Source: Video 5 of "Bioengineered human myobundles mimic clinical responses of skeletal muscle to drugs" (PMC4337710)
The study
The authors grow primary muscle precursor cells from human biopsies in a fibrin/Matrigel gel held on a frame, making three-dimensional engineered muscle tissues ("myobundles"), and test how these respond to electrical stimulation and to drugs.

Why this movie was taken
It is part of the tests of calcium handling and acetylcholine receptor function. Before tissue formation the cells were transduced with the calcium sensor GCaMP6 under a muscle-specific promoter (MHCK7); it is brighter when calcium rises. Fluorescence is shown in greyscale. A bolus of acetylcholine (10 mM in the caption) is added to the bath; the methods say drug was added 5 s into recording. The caption also mentions tubocurarine, an acetylcholine receptor blocker; it is unsure whether a tubocurarine-treated bundle is shown. The file opens with a title card and the last frame shows a single image panel. Shown in real time, about 75 s including title card(s); field of view 2 × 2 mm. Donor and culture age are not stated.

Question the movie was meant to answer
Does the calcium signal of the bundle change when acetylcholine is added, and if so when, where and for how long?

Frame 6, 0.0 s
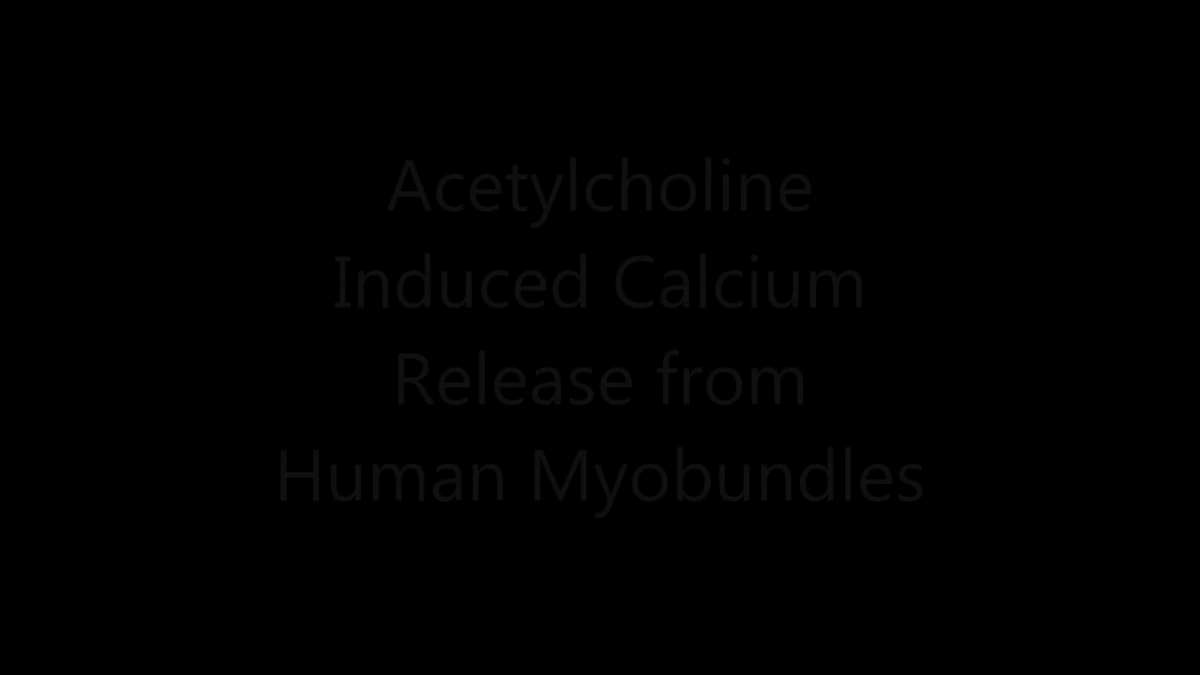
The myobundle is a small engineered human muscle: precursor cells from a biopsy fuse within a fibrin/Matrigel gel into multinucleated myotubes, which usually line up along the tension of the frame. It has no motor nerve, so acetylcholine added to the bath must stand in for the nerve terminal. In skeletal muscle generally, acetylcholine opens nicotinic receptors, cation channels in the surface membrane. The inward current depolarises the membrane and can trigger action potentials; voltage sensors (Cav1.1) in the transverse tubules then open ryanodine receptors, and the sarcoplasmic reticulum releases calcium that drives contraction. SERCA pumps return it to the store. Without innervation, receptors are often spread along the fibre, so a response need not be confined to one spot.

GCaMP6 under MHCK7 reports cytosolic calcium, mainly in differentiated muscle cells. It cannot by itself separate store release from entry across the membrane. The test is whether this chain works, and how long calcium stays up while agonist persists, since sustained exposure can desensitise receptors.

The muscle's state is still unknown: this frame holds only a fading title card, whose "induced calcium release" is the authors' claim. Resting calcium and any spontaneous activity must be judged from the first tissue frames before the drug.

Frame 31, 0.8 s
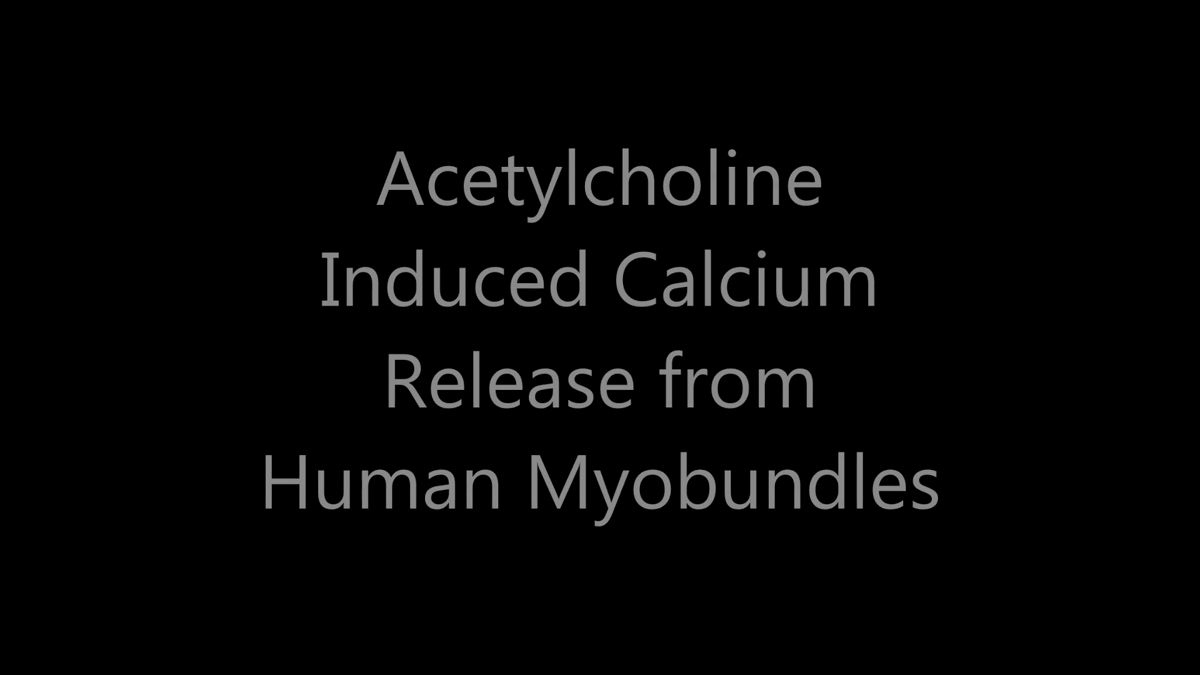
The myobundle has still not been shown: only the title card brightens over this interval, so nothing here reports GCaMP6 fluorescence, and the muscle's resting calcium remains unknown. The title card also uses up file time, so the drug addition, given in the methods as 5 s into the recording, should fall later than 5 s on this movie's clock; the exact offset depends on when the tissue first appears.

The delay matters for reading the response. Once a bolus enters the bath, acetylcholine must mix and then diffuse through gel and between packed myotubes, whereas receptor opening and store release in skeletal muscle take only milliseconds. Any lag or spread over seconds would therefore probably reflect drug delivery more than the speed of excitation–contraction coupling.

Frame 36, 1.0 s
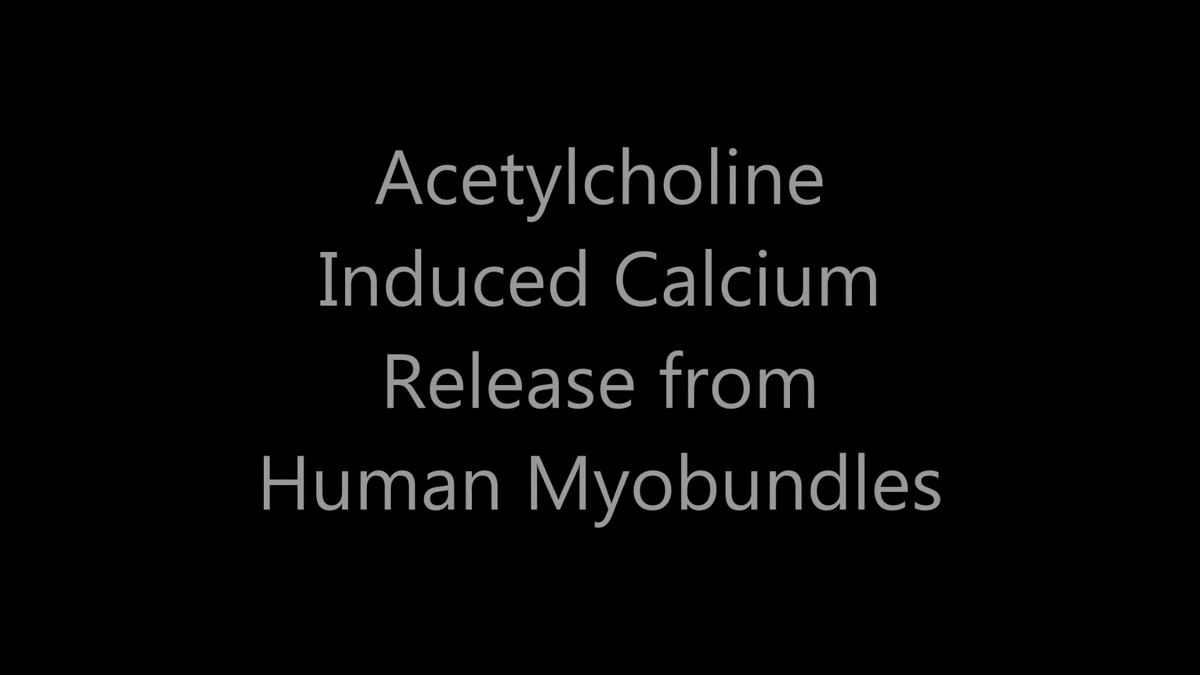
The myobundle is still out of view. Only the title card changes between 0.8 and 1.0 s, so this interval says nothing about the muscle's calcium, at rest or stimulated. The title names acetylcholine but not tubocurarine, which leaves open whether a blocked bundle will appear. Without one, the movie alone could not show that a calcium rise needs nicotinic receptors.

The dose matters for what follows. In other preparations, muscle nicotinic receptors are half-activated by roughly tens of micromolar acetylcholine. If 10 mM is the bath concentration, it is far above that, so receptors should probably open strongly even if acetylcholinesterase in the tissue destroys some of the agonist. Such an excess also favours desensitisation, and prolonged depolarisation can inactivate sodium channels, so a later fall in calcium would not by itself mean the drug had gone.

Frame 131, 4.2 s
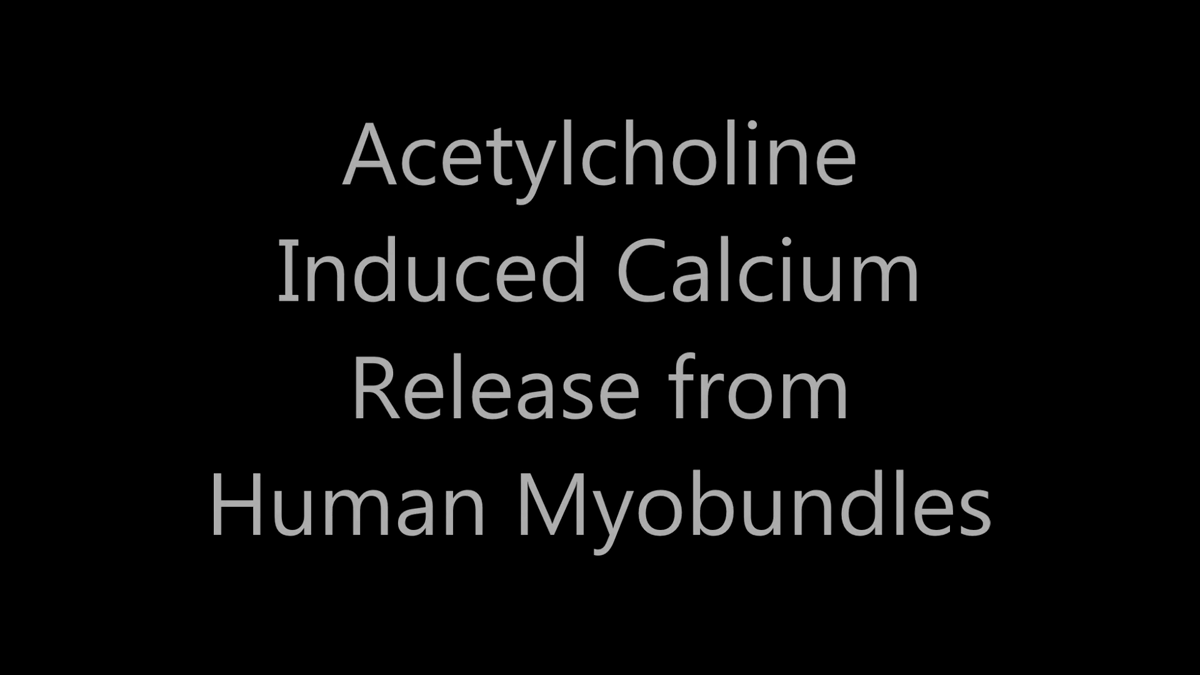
The myobundle is still hidden at 4.2 s, so its calcium remains unmeasured; the title card has reached full brightness and is now fading out. If the recording starts soon after, and has not been trimmed, acetylcholine should arrive at roughly 9 to 10 s on this clock. That would leave about five seconds of drug-free muscle.

That baseline matters because cultured myotubes without a nerve can fire spontaneously in other preparations, so only a change beyond resting activity can be credited to the drug. Two limits apply to any rise. GCaMP6 follows calcium with a lag and decays over hundreds of milliseconds, so rapid repeated release would probably merge into a sustained signal. Contraction can also move fibres through the focal plane, so brightening that comes with movement is not purely a calcium change.

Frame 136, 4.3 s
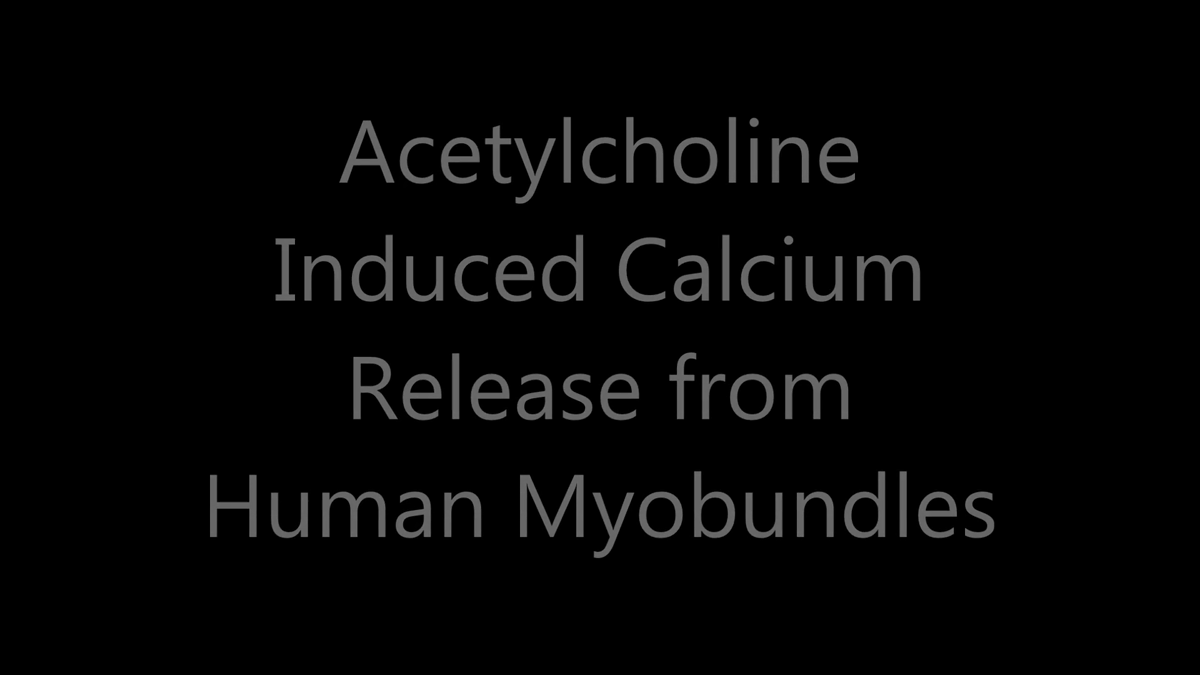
The myobundle is still not in view at 4.3 s. Only the title card dims further, so the muscle's resting calcium and any spontaneous firing remain unmeasured.

The title's word "release" goes further than a GCaMP6 rise alone could. In other work, nicotinic receptors of immature or non-innervated muscle are largely the fetal type, with a gamma subunit and openings about three times longer than the adult form; they pass some calcium, though less than the adult form (PMC7506097). A second entry route is possible: in cultured human myotubes, responses to a nicotinic agonist were abolished by a broad blocker of voltage-gated calcium channels and cut by about 60% by a T-type blocker, so entry after depolarisation can matter (PMC13264364). Mature skeletal muscle needs little outside calcium for store release, but these myotubes may not be mature enough to follow that rule. Separating the routes would take tests such as blocking ryanodine receptors or removing bath calcium. Tubocurarine would not do it, since it blocks the receptor upstream of all of them.

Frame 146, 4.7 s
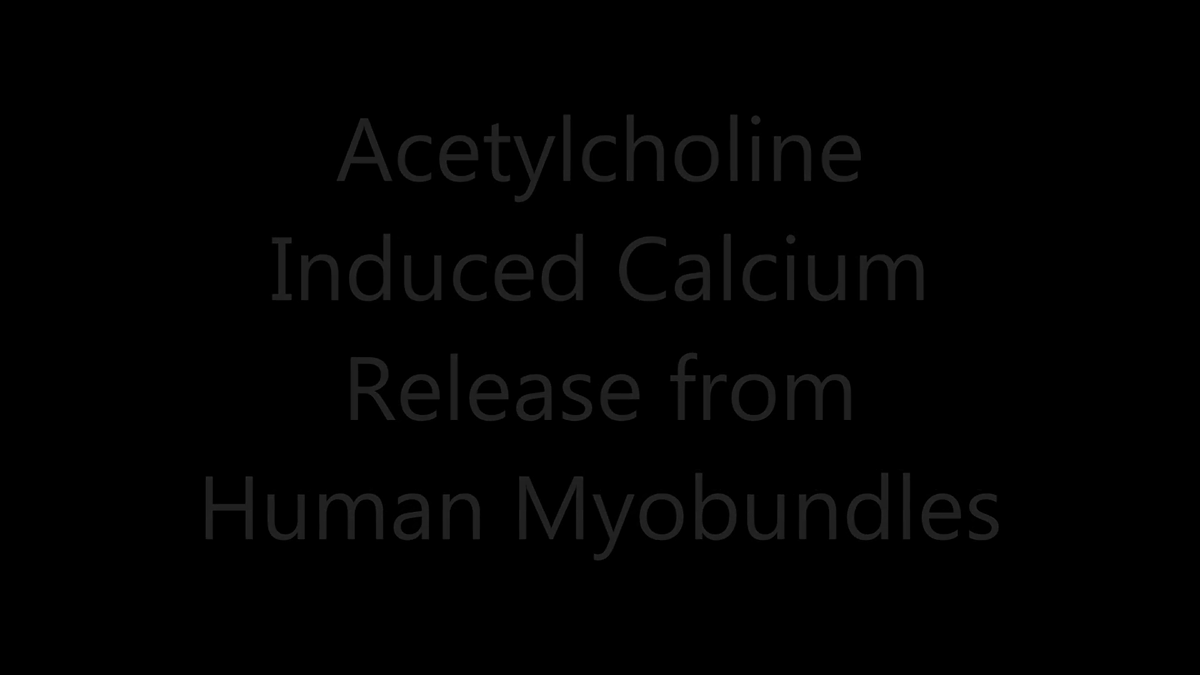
The myobundle is still unseen at 4.7 s. The title card has almost faded out, so this interval adds nothing about the muscle's calcium, and tissue should probably appear within moments.

When it does, darkness will need careful reading. In other muscle preparations, resting cytosolic calcium is around 50 to 100 nM, below the few-hundred-nanomolar affinity typical of GCaMP6 variants, so healthy, relaxed myotubes should be dim. A dark region could therefore be quiet muscle, or undifferentiated cells or bare gel with little sensor, and only a later calcium rise could tell these apart. The sensor also responds steeply and then saturates. If acetylcholine drives strong release, a bright plateau could hide further rises or partial falls in calcium, so brightness will not scale directly with its concentration.

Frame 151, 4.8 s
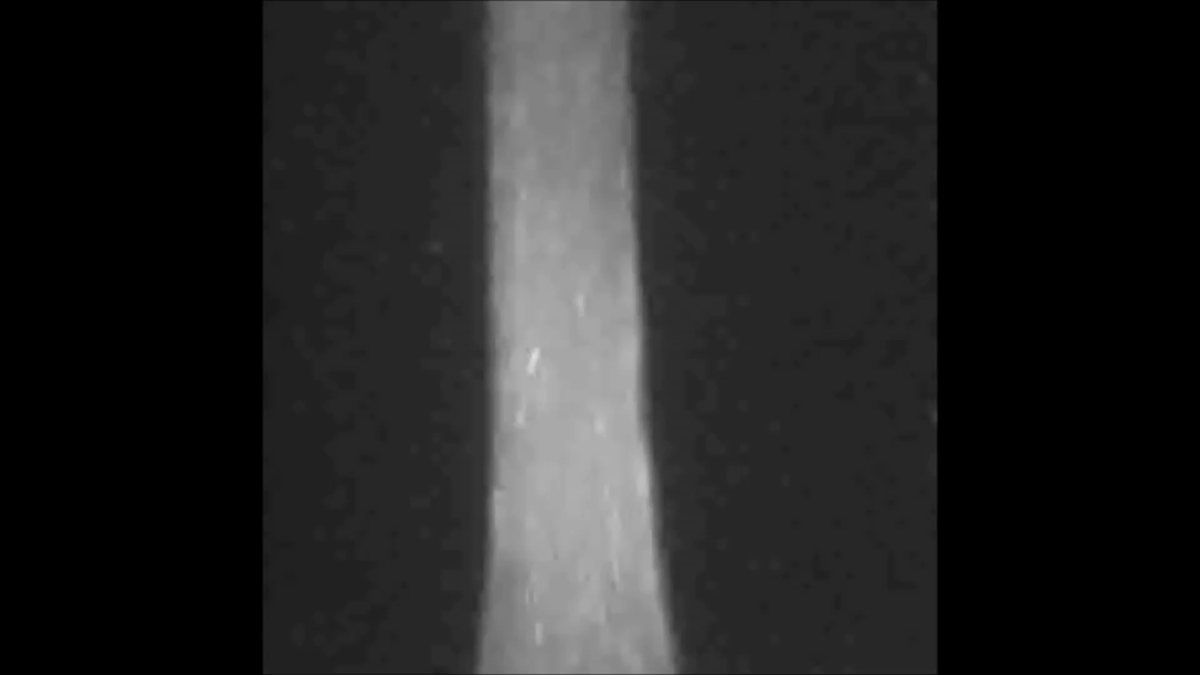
The myobundle is probably at rest here, before acetylcholine, with its muscle cells giving a moderate GCaMP6 signal along a cord about 0.4 to 0.6 mm wide. The signal is brightest in the middle, roughly 1.6 times that at the narrow end and 1.3 times that at the wide end. The middle may hold more muscle cells or more sensor per area, or be lit more strongly, so later differences along the bundle need to be judged against this start. One frame cannot show whether the level is steady. I earlier expected relaxed muscle to look dim, but this grey need not mean raised calcium: the sensor has some fluorescence at resting calcium, the display scaling is unknown, and light from many layers of a thick tissue adds up and blurs single myotubes.

A few short, brighter streaks lie mostly along the bundle's axis, as expected if cells align with the tension between its anchors. They could be myotube segments with more sensor, spontaneously active cells, or damaged cells that no longer clear calcium. Flickering would favour activity; constant brightness would favour the others.

If recording starts here untrimmed, acetylcholine is due near 9.8 s.

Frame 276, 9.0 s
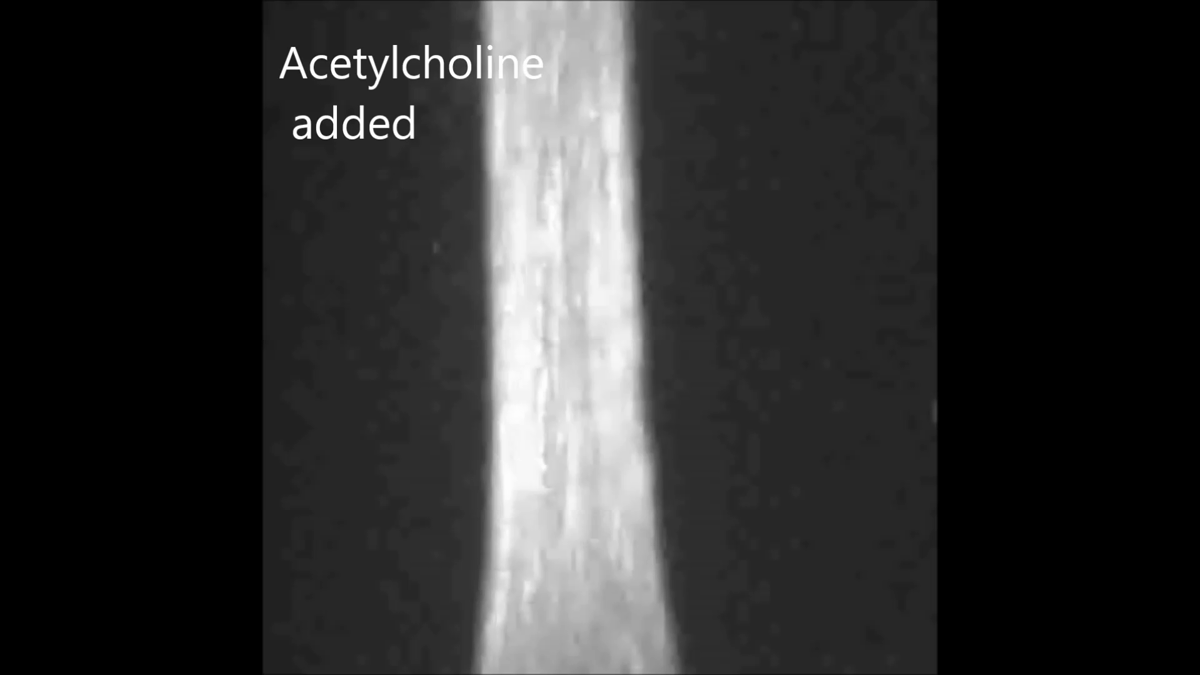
The muscle responds to acetylcholine: its myotubes go from steady resting calcium to a strong rise across most of the bundle within about a second. GCaMP6 stays level until the drug is marked as added, at about 7.6 s, and the scattered streaks barely flicker, arguing against obvious spontaneous firing. The first change follows about half a second later: at 8.2 to 8.3 s one thin myotube-like line, about half a millimetre long, lights up in the middle, while the tissue toward the narrow end begins a broader rise. By 8.5 s the narrow end has gained roughly 40 to 60% over its resting signal, the middle 5 to 25% and the wide end almost nothing. By 9.0 s long parallel stripes are bright.

Elongated responders suggest calcium rises along whole myotube lengths, probably because nicotinic depolarisation triggers action potentials that spread to the store-release machinery, although widely distributed receptors could do the same. The lead of the narrow end would fit acetylcholine reaching that part first, though excitability could also differ along the tissue. Darker central stripes may hold later, weaker or sensor-poor cells. The outline hardly moves or narrows, so movement cannot explain the brightening.

My 9.8 s estimate was too late, so the drug-free lead-in was shorter than the methods suggested and the recording was probably trimmed.

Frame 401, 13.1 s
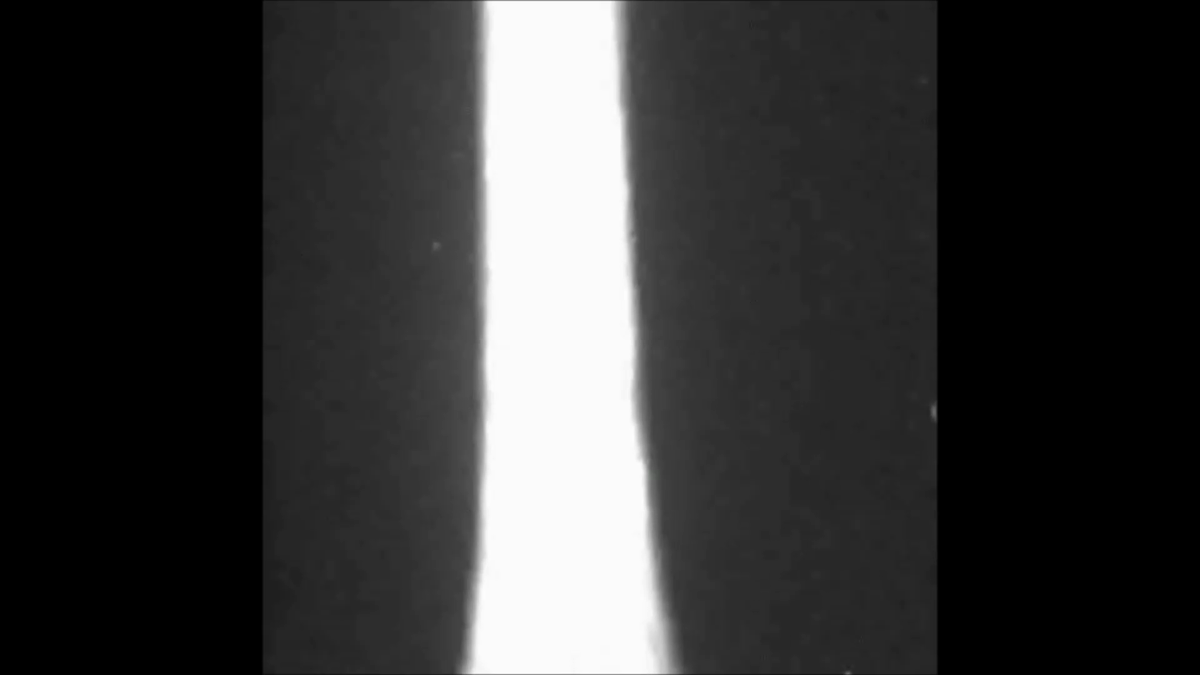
Acetylcholine now holds calcium high along the whole visible muscle. The rise has passed from the narrow end toward the wide end: relative to each region's resting GCaMP6 signal, it starts at the narrow end by about 8.3 s and at the wide end half a second or so later. The middle was brightest at rest, so it reaches the display's ceiling first, with most stripes merged there by 9.7 s; the wide end fills last, by about 12 s. By 13.1 s nearly all of the bundle is clipped.

The onset covers nearly 2 mm at very roughly 3 mm/s, far slower than muscle action potentials, which other work puts at tenths of a metre per second or more. This favours uneven drug arrival by bath flow and tissue penetration, though graded excitability could also delay the wide end. Many darker central stripes were therefore probably late responders, although out-of-focus light could mask silent cells.

With no visible fall, release and any entry probably still match SERCA removal, but clipping would hide partial decline or desensitisation. From about 10 s the whole bundle also shifts sideways, by some 15 to 20 µm at 13.1 s, while a speck in the bath stays put, compatible with growing tension or with fluid flow.

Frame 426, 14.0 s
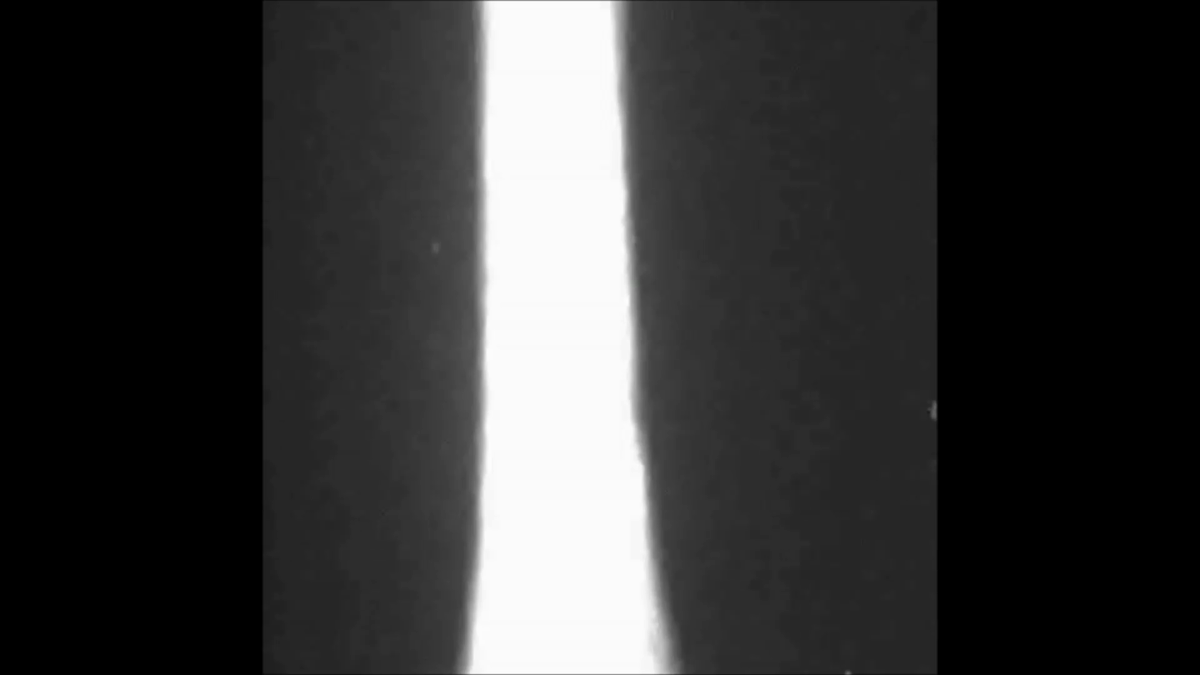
The muscle keeps its calcium high, with no clear recovery nearly six seconds after the first myotubes responded. GCaMP6 stays at or near the display's ceiling along almost the whole visible bundle. A faint dip shared by almost the entire bundle comes and goes with blocky edges, so it is probably video compression, not a calcium oscillation. The unclipped glow beside the bundle does not obviously fade either, weakly arguing against a large hidden fall.

A single twitch would have faded by now: in the study's own recording of an electrically paced bundle, each twitch signal leaves the ceiling and is nearly back to its starting level within about half a second of its onset. The myotubes are therefore probably still being driven, either by repeated action potentials or by maintained depolarisation, as in a contracture; the sensor is too slow and too bright here to separate them. The sideways shift of the bundle continues, by about another 4 µm along its length, while calcium is high. That slow bowing is compatible with tension building between the anchors, though lingering fluid flow remains possible and force is not measured.

